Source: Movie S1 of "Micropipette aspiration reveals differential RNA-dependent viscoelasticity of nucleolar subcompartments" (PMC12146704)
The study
The authors use micropipette aspiration, in which a known suction pressure is applied through a fine glass pipette, to probe nucleoli inside nuclei isolated from Xenopus laevis oocytes (stage V-VI) into mineral oil. They compare the nucleolar subcompartments and test the role of RNA.

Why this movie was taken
It is a basic example of the method on a nucleolus; no RNase is described for it. The granular component (GC, outer compartment) is labelled with NPM1-RFP (magenta) and the dense fibrillar component (DFC, inner compartment) with FIB1-eGFP (green), both expressed from injected mRNA. Confocal fluorescence is overlaid with simultaneous DIC, which shows the pipette. The pipette walls look slightly green because FIB1-eGFP from the nucleoplasm sticks to them. Single panel, pipette above, nucleolus below. The text gives 19 Pa suction for this experiment; whether it is constant throughout is not stated. Frames are 2 s apart; the clock (min:s) runs from 00:00 to 05:00. Scale bar 5 µm.

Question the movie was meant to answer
How does the nucleolus respond to suction at the pipette tip, which compartments are affected, and how does the response change with time?

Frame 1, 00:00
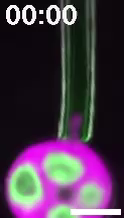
The nucleolus makes ribosomes, and it holds its layers together without a membrane. Xenopus oocytes carry many extrachromosomal nucleoli built on amplified rDNA. From other work, rRNA is transcribed near the border between the fibrillar centre and the DFC, processed in the FIB1-rich DFC, then moves outward into the NPM1-rich GC for ribosomal subunit assembly. These layers are thought to be coexisting condensates, held by weak multivalent protein and RNA contacts.

Here the GC forms a continuous, rounded matrix about 10 µm across, embedding several separate DFC bodies. Some DFC bodies have FIB1-poor interiors, probably fibrillar centres, and a gap lacking both markers may be a nucleoplasm-filled void. The round outline fits a body shaped by surface tension, but roundness alone does not prove fluidity.

Suction will test whether each compartment stretches and stops, as an elastic solid would, or keeps flowing. The nucleolus is already in contact with the roughly 2 µm pipette mouth, and a faint NPM1 tongue extends a few micrometres inside. This is probably GC that has begun to enter, although its dimness could mean that it is thin or out of focus. The DFC body nearest the mouth remains outside, with no protrusion toward it.

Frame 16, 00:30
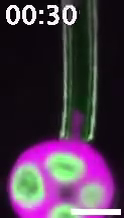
The GC holds still for almost all of these 30 s. Its NPM1 tongue stays at roughly 2.6 µm inside the pipette until 00:28, with no measurable creep, then its tip steps forward by about 0.3 µm at 00:30. A standing tongue suggests that suction is roughly balanced by what opposes entry, such as surface tension or GC sticking to the glass. A viscous body under steady, sufficient suction should creep from the outset, so the late start probably reflects rising suction or a tongue breaking free, although no pressure trace is shown. Any fast elastic jump could have happened before the movie began.

The DFC does not join in: the body nearest the mouth stays rounded and embedded in GC, with no FIB1 drawn toward the opening. The FIB1-poor interiors of the DFC bodies change appearance, most clearly in the body at the side, but this probably reflects slight rotation or focus drift rather than strain, since their outlines barely change and nucleolus and pipette shift together.

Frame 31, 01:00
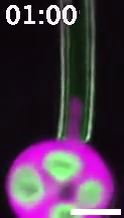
The GC is now being drawn steadily into the pipette. Its NPM1-labelled tongue lengthens from about 3 to 4.3 µm, advancing at a nearly even rate of roughly 0.04 µm/s, while its continuous base shows fresh GC feeding in from the nucleolus. This confirms that the slight creep noted at 00:30 was the start of real entry. If suction is constant, such unslowed extension favours viscous flow: weak protein and RNA contacts probably break and re-form as GC moves, and suction exceeds the surface tension resisting a narrow protrusion. Rising suction or slow elastic creep is not yet excluded; an elastic tongue should eventually stop.

The DFC still sends no FIB1 into the tongue. The nearest body stays outside the mouth, its inner side slightly more tapered, perhaps moulded by surrounding GC flow. However, one side body dims while the other brightens and enlarges in section, so a slight roll of the nucleolus is as likely.

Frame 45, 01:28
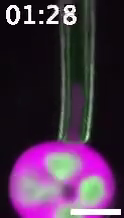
The GC pauses, then flows in faster. Its NPM1 tongue stands almost still near 4.3 µm until about 01:12, then lengthens to 5.6 µm by 01:28 at roughly 0.07 µm/s, faster than before. A stall alone could suggest an elastic limit, but renewed advance shows that the GC had not reached one. Simple viscous flow under constant suction should not halt and restart either, so suction probably changed, or the tongue caught briefly on the glass. The whole nucleolus is also drawn slightly closer to the mouth, as stronger suction would do.

The DFC contributes no visible FIB1 to the tongue. Until 01:24 the nearest body keeps its shape just outside the mouth, while one side body gradually fades. Between 01:24 and 01:28 that side body gives way to a diffuse patch reaching toward the void, and the nearest body loses its FIB1-poor centre. A change this abrupt, with the tongue dimming too, is most likely a shift in optical section or a roll of the nucleolus, not DFC dissolution, fusion or flow.

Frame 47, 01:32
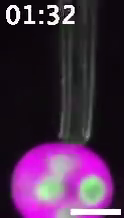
The GC has probably not retracted: the optical section has moved to another depth of the nucleolus, so tongue length cannot be read at 01:32. At 01:30 the NPM1 tongue still reaches about 5.7 µm, but two seconds later it has almost vanished along with the FIB1 signal on the pipette walls and in its lumen. Real GC recoil would not remove FIB1 from the glass, and no NPM1 is seen sliding back toward the mouth.

The DFC bodies fit the same reading. The body nearest the mouth fades, a compact FIB1 body brightens deeper in the GC, the void nearly disappears, and the nucleolus becomes slightly narrower, as in a section farther from its equator. The new body was already emerging at 01:30 within the diffuse patch noted earlier, so that patch was probably its out-of-focus edge. The faint FIB1 bridge to the nearest body could be a real link in depth or overlapping blur; fusion within seconds is unlikely. No FIB1 is seen entering the pipette.

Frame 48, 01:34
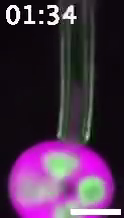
The GC tongue did not retract at 01:32. With the section back near the pipette axis, NPM1 again reaches about 5.9 µm inside, dim but continuous with the nucleolus, and FIB1 returns to the glass at the same moment. GC could not plausibly withdraw and re-enter that far in 2 s when it has been advancing at about 0.05 µm/s. The tip lies slightly beyond its 01:30 position, as expected if viscous entry continued out of view, though a gain of about 0.2 µm is close to the measurement error.

The DFC bodies confirm the change in depth: the one nearest the mouth is bright again, the compact deeper body blurs into a diffuse patch, and the void partly reappears. The FIB1 bridge between them is no longer distinct, so it was probably overlapping blur rather than fusion. The nearest body is wedge-shaped, but its narrow end points away from the mouth and GC still separates it from the opening, so nothing shows FIB1 being pulled in.

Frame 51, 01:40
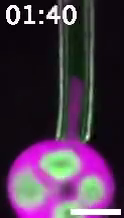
The GC is still flowing into the pipette. With the section back on the pipette axis, its NPM1 tongue is bright and continuous, reaching about 6.1 µm, against 5.6 µm at 01:30. That averages near 0.05 µm/s, perhaps slower than the 0.07 µm/s just before the focus excursion, so entry continued while the tongue was out of view. At about three mouth diameters long it shows no sign of stopping, which suits viscous flow, although the earlier pause and restart mean that its pace need not reflect the material alone. Its front is rounded, as surface tension would shape a liquid thread.

The DFC bodies recover their former appearance: the side body that gave way to a diffuse patch returns as a distinct rounded body, and the nearest regains its FIB1-poor centre. Neither had dissolved or fused, and the wedge at 01:34 was probably an off-centre section. The nearest body now lies broadside to the mouth, a little under 1 µm from it. Its upper edge rises slightly toward the opening, perhaps from GC drag or residual roll, but no FIB1 extends into the tongue.

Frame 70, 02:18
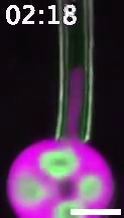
The GC keeps entering the pipette, but at about half its recent pace. Its NPM1 tongue lengthens from about 6.1 to 7.1 µm in 38 s, or roughly 0.03 µm/s. The tip creeps forward throughout rather than stopping, so GC contacts are probably still rearranging. The slowdown could come from added viscous drag along a longer tongue, a fall in suction, or an elastic component beginning to resist; only continued advance or a plateau can separate these. The nucleolus itself is pulled about 0.3 µm further onto the mouth.

The DFC body nearest the mouth stays in the nucleolus and keeps its FIB1-poor centre, but it begins to be drawn out. From about 01:50 its shoulder facing the opening sharpens into a faint FIB1 point beneath the tongue, and by 02:18 only a thin layer of GC is left above it. The point grows steadily and lies where GC converges on the mouth, so GC flow is probably tugging on the DFC. Roll of the nucleolus may contribute, since one side body fades and blurs over the same interval. No FIB1 has clearly joined the tongue.

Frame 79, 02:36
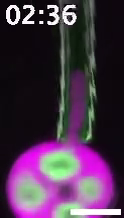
The GC stops entering the pipette and then gives ground. Its NPM1 tongue levels off at about 7.2 µm from 02:22 to 02:34, then drops to about 6.7 µm within 2 s at 02:36. The whole nucleolus slips about 0.3-0.4 µm away from the mouth over 02:32-02:36, which accounts for most of the loss. The tongue measured from the nucleolar surface shortens by only about 0.2-0.3 µm. An elastic limit under constant suction could explain the stall, but not the nucleolus backing off, so suction has probably fallen. The pipette also moved during the scan at 02:36, judging from its jagged walls, so a mechanical nudge may have helped.

The DFC body nearest the mouth is drawn out most just before this. Its FIB1 point reaches the mouth by about 02:30, meeting FIB1 already on the glass, then pulls back as the nucleolus slips at 02:36, leaving a smoother oval. That timing favours GC drag on the DFC over roll alone, but FIB1 in the tongue itself does not rise. FIB1 also brightens beside the glass near the mouth, outside the tongue, so that signal is probably adsorbed protein rather than aspirated DFC.

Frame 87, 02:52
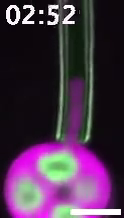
The GC is now flowing back out of the pipette, and it does so unevenly. Its NPM1 tongue holds near 6.6 µm until 02:40, shortens to about 6.2 µm by 02:44-02:46 at nearly 0.1 µm/s, then only creeps to about 6.1 µm by 02:52. The pipette walls stay sharp, so focus loss cannot explain it. Neither viscous entry nor an elastic plateau should reverse under constant suction, so suction has probably fallen or reversed. A quick step followed by slow return could be a small elastic recoil before viscous flow takes over, or simply a stepwise change in pressure; without a pressure record these cannot be told apart. The nucleolus drifts slightly farther from the mouth meanwhile.

The DFC body nearest the mouth keeps its oval form and FIB1-poor centre. Its FIB1 point toward the opening shrinks to a faint trace, as expected if the GC no longer pulls on it. One side body fades steadily while the opposite one regains a FIB1-poor centre, which suggests slow roll rather than DFC loss.

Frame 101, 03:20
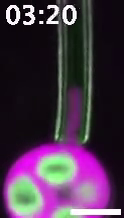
The GC keeps withdrawing from the pipette at a steady pace. Its NPM1 tongue shortens from about 6.1 to 5.3 µm, or roughly 0.03 µm/s throughout, slower than the quick step at 02:40-02:46 but with no clear further slowing. It stays continuous with the nucleolus, so material is probably rejoining the GC rather than pinching off. An elastic stretch running down should fade toward a stop, so this constant rate suits viscous flow out of the mouth, driven by surface tension, outward pressure or both. The drive is unrecorded and may itself be changing.

The DFC still contributes no FIB1 to the tongue. The nearest body becomes a smoother oval with a slit-like FIB1-poor centre and loses the last of its point toward the mouth. One side body brightens and enlarges, most likely because continued slow roll brings it into section.

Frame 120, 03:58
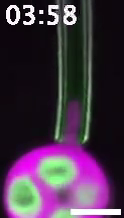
The GC keeps flowing back out of the pipette at an unchanged rate. Its NPM1 tongue shortens from about 5.3 to 4.1 µm at roughly 0.03 µm/s, the same as over the previous half-minute. A stored elastic stretch running down, or GC increasingly stuck to the glass, should make withdrawal fade toward a stop, so both look less likely as the main control. Steady retreat suits a viscous thread under a low or reversed suction, although a gradual pressure change could give the same pace. The nucleolus is also backing away: by 03:58 its surface lies about 0.4 µm outside the mouth, joined to the tongue by a short neck of GC. Part of the tongue's apparent shortening is therefore this retreat. Fading suction would stop holding the nucleolus against the glass, and outward pressure would push it off.

The DFC body nearest the mouth keeps its rounded form and slit-like FIB1-poor centre, with GC still between it and the opening. The small changes in the side bodies fit continued slight roll or focus drift, and no FIB1 trails into the tongue.

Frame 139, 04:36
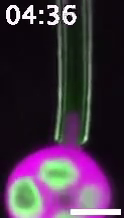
The GC is still draining out of the pipette at the same pace. Its NPM1 tongue shortens from about 4.0 to 2.9 µm inside the mouth, steadily near 0.03 µm/s, and so approaches the 2.6 µm seen at the start. The protrusion itself has not yet recovered: the nucleolus now stands about 0.5 µm off the mouth, so tongue plus neck still reach about 3.4 µm from the nucleolar surface. An unchanging rate as the tongue shortens would fit GC whose resistance comes mainly from squeezing through the mouth, pushed or pulled by a roughly constant force. It does not separate surface tension from outward pressure, and slow elastic recovery remains possible with the pressure unknown.

The DFC body nearest the mouth keeps its oval form and slit-like FIB1-poor centre, still behind a layer of GC. Its steadiness suggests that the withdrawing GC moves without deforming it.

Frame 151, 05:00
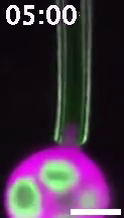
The GC keeps withdrawing without a stop. Its NPM1 tongue shortens from about 2.9 to 2.0 µm inside the mouth at roughly 0.03-0.04 µm/s, now below the 2.6 µm seen at the start. This does not mean that the protrusion is shorter than it began: the nucleolus has backed about 0.6 µm off the mouth, and from its surface tongue and neck together still reach about 2.7 µm, as at 00:00. The movie therefore ends with the GC close to its starting shape but still moving, so whether that shape is a resting state is not shown. Steady retreat fits viscous GC rejoining the nucleolus under low or reversed suction, while slow elastic recovery remains possible without a pressure record.

The DFC body nearest the mouth keeps its oval outline and slit-like FIB1-poor centre, while a side body fades, probably from roll or focus drift. Over the five minutes, GC moves several micrometres in and back out over tens of seconds to minutes. The DFC was at most drawn into a faint point at the mouth around 02:30 and rounded up again, with no clear FIB1 entry. This shows that GC yields readily, but does not establish DFC stiffness, because the DFC was never itself aspirated.

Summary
The nucleolus holds its layers together without a membrane: a continuous NPM1-rich GC embeds separate FIB1-rich DFC bodies. Suction tests how readily each layer rearranges. At 00:00 a GC tongue already reached 2.6-2.7 µm into the pipette. It stood still until 00:28, advanced at about 0.05 µm/s to 4.3 µm, paused from about 00:58 to 01:12, then advanced at 0.07 µm/s to 5.6 µm by 01:28. A brief focus shift at 01:32 only mimicked retraction. Entry then slowed to about 0.03 µm/s and levelled off at 7.2 µm from 02:22 to 02:34. At 02:36 the nucleolus slipped off the mouth and GC began to leave: two quick steps, then a steady 0.03 µm/s, to 5.3 µm at 03:20 and 2.0 µm at 05:00. Because the nucleolus had backed 0.6 µm off the mouth, its protrusion ended about as long as it began. Starts, pauses and reversal probably followed changes in pressure. The nearest DFC body was drawn into a faint point toward the mouth, strongest around 02:30, and then rounded up. Other changes in the DFC bodies are best explained by roll and focus drift, without clear fusion.

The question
The movie answers partly. It clearly shows that GC enters the pipette and leaves again over tens of seconds to minutes (00:30, 01:28 and 02:18 for entry; 03:20 and 05:00 for withdrawal). Renewed advance after a pause, and steady withdrawal without fading, favour viscous flow, but with no pressure record, slow viscoelastic deformation and recovery remain possible. The pauses, slowing and reversal cannot be assigned to the material alone. No clear FIB1 enters the tongue in any frame, so GC is the compartment visibly aspirated; the DFC is at most tugged from 01:50 to 02:34. Its own resistance is untested here. In the same study's Movie S5, a DFC body at the mouth does enter as a thin FIB1 cone, advancing about 2 µm in two minutes and less than 1 µm over the next four and a half, so the DFC can yield, but ever more slowly.

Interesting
1. GC withdraws at 0.03 µm/s, about half its fastest entry rate. Earlier work put the surface tension of the NPM1 phase in living cells near 0.4 µN/m (listed in PMC12289542), which in a tongue 0.5-1 µm in radius gives only 1-2 Pa, far below the 19 Pa quoted. If so, surface tension alone would withdraw GC much more slowly than full suction draws it in. Outward pressure may therefore have helped, which would also push the nucleolus off the mouth. This is a guess; recorded pressures and a search for the pressure that holds the tongue still would test it. In Movie S3, a GC tongue freed from the pipette flattens within about two minutes, so some return without pressure is real.

2. The GC tongue looks narrower than the pipette lumen and dimmer than the nucleolus. A nucleoplasm layer might lubricate it, or NPM1 might be diluted there. Confidence is low, because glass refraction and sectioning could do the same. Z-stacks, a nucleoplasmic dye and a second GC marker would help.

3. The GC layer above the nearest DFC body thins from about 1.1 to 0.7 µm during aspiration and recovers only to about 0.9 µm, while the DFC bodies stay separate with recurring FIB1-poor cores. GC flow may have carried the DFC outward, or roll may mimic this. The bodies may be stiffer than GC, tethered by rDNA and nascent RNA, or simply little stressed. Aspirating a DFC body with DNase, RNase or transcription inhibition could separate these. A fibrillar-centre marker and an inert nucleoplasmic tracer would identify the cores and the marker-poor void.

